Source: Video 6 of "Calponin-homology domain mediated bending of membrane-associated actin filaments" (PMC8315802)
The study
The authors use purified proteins, without cells, to ask how the N-terminal part of the fission yeast IQGAP protein Rng2, which contains an actin-binding calponin-homology domain, interacts with actin filaments when it is anchored to a membrane.

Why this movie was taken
In fission yeast, actin filaments of the cytokinetic ring are closely associated with tropomyosin (Cdc8), so the authors repeated their assay with tropomyosin-decorated filaments. Pre-polymerised rabbit muscle actin, partly labelled with Alexa488 (shown in grey), was incubated with unlabelled tropomyosin and added to a glass-supported lipid bilayer carrying His6-tagged Rng2(1-189) on nickel-chelating lipids. Only actin is visible. TIRF microscopy shows fluorescence close to the bilayer. Two example sequences are side by side, each with its own clock starting at 0 sec; the left clock reaches 11 sec, and the right panel is black in the last frame, probably because its sequence is shorter. Scale bar 1 µm.

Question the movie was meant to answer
What do tropomyosin-decorated actin filaments do as they bind to a membrane carrying this Rng2 fragment?

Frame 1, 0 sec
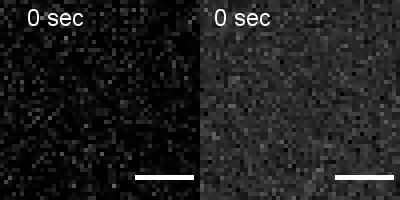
The system is a stripped-down version of the link between actin and membrane in the fission yeast cytokinetic ring. In cells, Rng2 helps organise actin filaments at the division site, where the tropomyosin Cdc8 lies along them. Here the His6 tag of Rng2(1-189) holds the calponin-homology domain on nickel-chelating lipids. The anchors can probably diffuse within the bilayer, so an arriving filament could engage many of them along its length, one after another. The listed components include no myosin, so any shape change would have to come from binding, thermal motion or flow.

Bare actin is stiff, with a persistence length near 10 µm in other work, and tropomyosin generally stiffens it further. A filament of a micrometre or so should therefore settle almost straight unless Rng2 bends it. Tropomyosin could also block Rng2's binding sites, so the experiment tests both whether decorated filaments bind and what shape they take.

At 0 sec neither membrane holds a recognisable filament: both fields show only speckle, with no continuous line, so landing has yet to begin here. Unlabelled Rng2 and tropomyosin would be invisible in any case. The higher even background in the second example may reflect labelled actin in solution, or just display scaling.

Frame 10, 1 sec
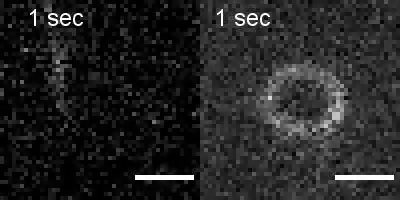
Tropomyosin-decorated actin does bind the Rng2 membrane, and in the second example it bends into a full ring in little more than a second. The filament first settles as a nearly straight line about 1.4 µm long, along what becomes the tail and the adjoining side of the ring. Over the next few tenths of a second patchy signal appears over the top, then down the opposite side and round the bottom until it meets the tail. Binding therefore probably advances anticlockwise away from the tail, and the curve forms after landing rather than arriving ready-made. The tail flickers but stays outside the ring, and the brightest stretch lies near it, perhaps where filament lengths overlap.

The ring is about 1.1 µm across, so its perimeter is roughly 3.5 µm. Polymerisation is far too slow to build that in a second, so pre-formed filaments are landing. With a persistence length near 10 µm, closing such a circle costs roughly 50 kT, which makes thermal bending alone unlikely. Successive Rng2 attachments probably pay that cost, though flow could help guide the landing.

In the first example a filament lands from the field edge within the first half second. Its attached stretch then lengthens and is nearly straight, with at most a slight bend at its tip.

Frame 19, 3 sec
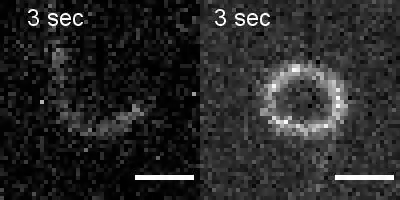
Membrane attachment is bending the filament in the first example as it spreads along it. The filament is still nearly straight at 1 sec, then its attached front turns sideways at about 2 sec and heads back up by 3 sec, making an open hook that has turned by somewhat more than 90°. The front gained roughly 1.5 µm in about one and a half seconds, too fast for elongation at ordinary actin concentrations, so pre-formed filament is probably zippering down. Each newly bound stretch curves the same way, as expected if successive Rng2 contacts impose a consistent bend. A uniform flow would not easily turn the front back on itself, which weakens that alternative.

In the second example the ring keeps its size but becomes brighter and more continuous, so the curvature is stable. The extra signal may be actin settling closer to the glass or starting a second turn; it rises gradually all round, with no front to tell these apart. The tail flickers but remains outside.

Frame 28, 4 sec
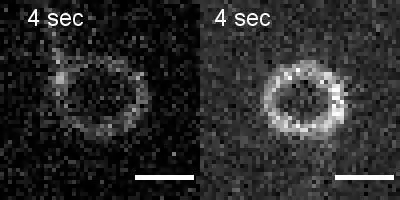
In the first example, Rng2 attachment has curled the tropomyosin-decorated filament all the way round until it meets itself. The attached front climbs the far side, turns back over the top, and reaches the straight incoming stretch near 4 sec, closing a ring roughly 1.3 µm across. The brightest spot lies at that meeting point, as expected if the front overlaps its own earlier stretch. The front covers about 2 µm in a second, faster than before, so zippering of pre-formed filament still fits better than growth. The stretch beyond the ring remains nearly straight, so the filament is not uniformly curved.

Traced inward from its tail, the first filament turns anticlockwise, and the second ring's tail position suggests the same. A shared handedness would mean that Rng2 bends actin according to filament polarity and helical structure, but two examples cannot establish that.

The second ring keeps its size and is brightest on the side joining its faint tail, possibly through further overlap.

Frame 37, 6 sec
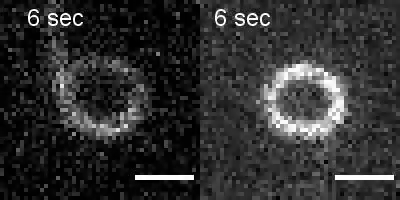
In the first example, Rng2 attachment keeps bending the decorated filament after the ring closes, so it begins a second turn over the first. The bright signal at the meeting point spreads down the near side by about 5 sec, then reaches the bottom and starts up the far side by 6 sec, while the top stays dim. This directional advance fits overlap better than the whole ring settling closer to the glass. The front covers very roughly 2 µm in two seconds, still in the original anticlockwise sense, so the bend direction persists for well over one turn. The two turns cannot be resolved, and the ring's size barely changes: actin is added without constriction, as expected with no motor. The incoming stretch remains outside, fairly straight.

The second ring also keeps its diameter but becomes brighter and more even, with its top and bottom now nearly matching the formerly brightest side. Further winding probably explains this, although no moving front is clear there; its faint tail persists.

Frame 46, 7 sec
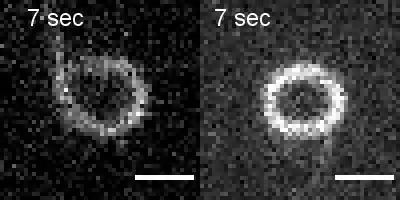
In the first example, Rng2-bound actin has nearly completed its second turn. The brighter, overlapping stretch climbs the far side at 6 sec, pauses there for over half a second, then bends quickly back over the top, and by 7 sec only the last stretch before the incoming filament still waits for it. The front averages a little over 1 µm per second, still anticlockwise. Signal behind it is about twice that of the single turn, as expected for two layers. The ring's outer edge stays put, but over the top the second turn appears to lie slightly inside the first, so the ring thickens inward rather than constricting. Two turns at this size need about 8 µm of actin, plausible for one long pre-formed filament, though a second filament following the first cannot be excluded.

The newly bound length probably comes from a free end hanging in solution that zippers down, but sliding of the filament around the ring would look similar. The incoming stretch runs out of view, so its length cannot settle this.

The second ring shows no clear further gain beyond flicker, suggesting that winding there has slowed or finished. Its tail remains outside, so the ring is stable without drawing in all the attached actin.

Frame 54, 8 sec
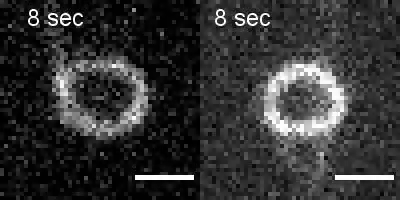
In the first example, Rng2-bound actin completes its second turn and probably starts a third. The last stretch before the junction brightens just after 7 sec. Then at about 8 sec the side just past the junction, where two turns already lie, rises by about half and stays there. That gain is close to what each earlier turn added, as expected for a third layer laid on two, while the top and far side hold their two-turn level. The ring's outer edge does not move, so added actin still does not constrict it.

Outside the ring, the incoming stretch wavers and blurs slightly but never leaves the junction, and its signal close to the ring stays roughly that of a single bound filament. It is probably near the membrane yet nearly straight, perhaps because few Rng2 contacts bend it. Nothing shows it being reeled in.

The second ring itself is unchanged, but its tail roughly doubles in signal by 8 sec and diffuse actin appears beside it, just outside the ring. More of that tail, or another filament, has probably come close to the membrane there without yet joining the ring.

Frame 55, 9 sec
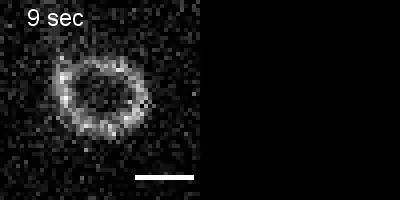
In the first example, the Rng2-bound ring of tropomyosin-decorated actin holds its shape while the brighter stretch below the junction edges a little further along. Its leading edge lies just past the junction, so the probable third turn has barely begun; the top and far side vary only within flicker. The bend in the first two turns therefore persists while more actin is added, as expected if many Rng2 contacts along the filament hold the curvature together and the release of any one matters little. A ring held only by flow or a passing thermal bend would be expected to relax or drift.

The incoming stretch looks hazier at this instant, but its signal beside the ring is only modestly below its usual level. That is within flicker, so it shows neither detachment nor winding in.

The second sequence has ended, so its blank panel does not mean that ring detached; it was intact when last seen at 8 sec.

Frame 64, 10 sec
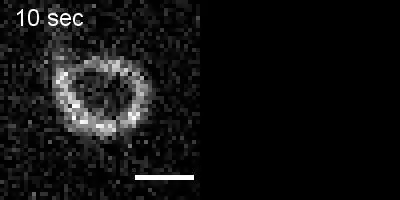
In the first example, Rng2 attachment lays a third pass of decorated actin along the ring. From 9 sec the brighter stretch moves down the side below the junction and reaches the bottom by 10 sec, anticlockwise as before, and each place it passes stays brighter. The gain is about half of the two-turn signal, the same amount the second turn added, while the top and far side do not change. An ordered front with a layer-sized gain fits further winding better than bound actin settling closer to the membrane. The front covers about 0.9 µm in 1.3 seconds, roughly 0.7 µm per second, slower than the first two turns, perhaps because less free filament remains or because bound actin crowds the Rng2 along this track.

The new signal falls mainly on the inner side of the earlier turns while the outer edge stays in place. The ring therefore thickens inward there, as a filament lying alongside the earlier turns would make it do, with no need for constriction.

The incoming stretch still wavers at the junction but stays about as strong, so the third pass brings no visible loss of it.

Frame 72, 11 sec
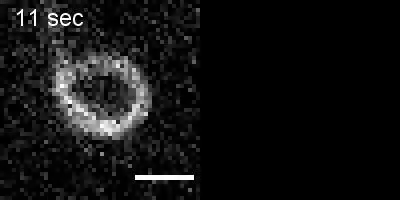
Rng2 attachment continues to hold the tropomyosin-decorated actin in a closed ring to the end of the sequence. The third pass creeps only a little further round the bottom by 11 sec, and no front climbs the far side. The ring therefore ends with about three layers from the junction to the bottom and two elsewhere, or roughly 2.4 turns, about 9 µm of actin. Winding has slowed strongly, either because little free filament remains or because the Rng2 along this track is occupied. The outer edge has not moved; the opening is smaller on the side with the third layer. The incoming stretch still wavers at the junction but remains attached and nearly straight.

Taken together, decorated filaments bind this membrane and curl into stable rings within seconds without any listed motor, so tropomyosin does not visibly prevent Rng2 from bending actin here. Tropomyosin is unlabelled, however, so these frames cannot show whether it stays on the curved stretches or is locally displaced by Rng2, and two examples cannot show how often rings form.

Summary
Rng2(1-189), held on a bilayer by its His6 tag, captures pre-formed, tropomyosin-incubated actin filaments and appears to bend them as successive contacts form along their length. Neither membrane shows a filament in the first frame. In the second example, a filament lands nearly straight and closes into a ring about 1.1 µm across just over a second later. The ring brightens to about 6 sec, probably through overlap, and is intact when last seen at 8 sec, when more actin gathers at its tail. In the first, a filament lands nearly straight within half a second, hooks by 3 sec and meets itself near 4 sec, closing a ring about 1.3 µm across. A second layer then travels round in the same direction and is complete by 7-8 sec. A third follows from about 8 sec, more slowly, and reaches the bottom of the ring by 10-11 sec. Each pass adds a similar step of signal. The front moves at about 1-2 µm per second in the first two turns and about 0.7 in the third, which fits zippering of existing filament rather than polymerisation. The outer edge of each ring stays put while added actin thickens it inward, so nothing suggests constriction, consistent with no listed motor. Nearly straight tails stay outside both rings.

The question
The movie answers the question clearly for these two examples: actin incubated with tropomyosin binds the Rng2 membrane and curls into stable rings within seconds. The frames at 0, 3 and 7 sec show this best, running from empty membrane, through an open hook in the first example and a closed ring in the second, to rings in both. The frames at 9 to 11 sec show the first ring lasting while a third layer is added. As a test of tropomyosin itself the answer is partial. Tropomyosin is unlabelled, so its presence on the curved actin is assumed, and there is no Rng2-free comparison here. In a companion movie with no tropomyosin listed, a filament also lands as a short stretch, closes a ring of about 1.2 µm in roughly 4 sec and winds on, so the two behave alike. In a wider companion field many filaments stayed only gently curved, so two selected sequences cannot show how often rings form.

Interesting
First, the first filament turns anticlockwise from its tail throughout, and the order of binding in the second ring suggests the same. In two companion sequences with the plus end marked and no tropomyosin listed, filaments also run anticlockwise from the plus end, which predicts that the plus end lies in the tail here. Rng2 may read actin's polarity and helical structure; in other work its soluble actin-binding domain shortens the filament's helical pitch (PMC9610768). Confidence is moderate, with only two rings. Marking one filament end on decorated actin in many rings would test it.

Second, actin winds on in layers: signal rises by nearly equal steps as each pass arrives, and later passes lie along the inner side of earlier ones. I am fairly confident of the layers, less so that one filament makes them all. Rng2 may set a preferred curvature, with the earlier turns guiding the later ones, though the two rings differ somewhat in size. Sparse or two-colour labelling would separate one long filament from several, and varying Rng2 density would test what sets the diameter.

Third, the first example's tail stays nearly straight while the ring beside it winds more than two turns, although its signal is roughly that of a single bound filament. Lying near the membrane may therefore not be enough to bend a filament; dense Rng2 contacts may be needed, and tropomyosin might hinder them locally. The straightness is clear; its cause is a guess. Imaging labelled Rng2 and Cdc8 with actin would show whether curved stretches gain Rng2 or lose tropomyosin.

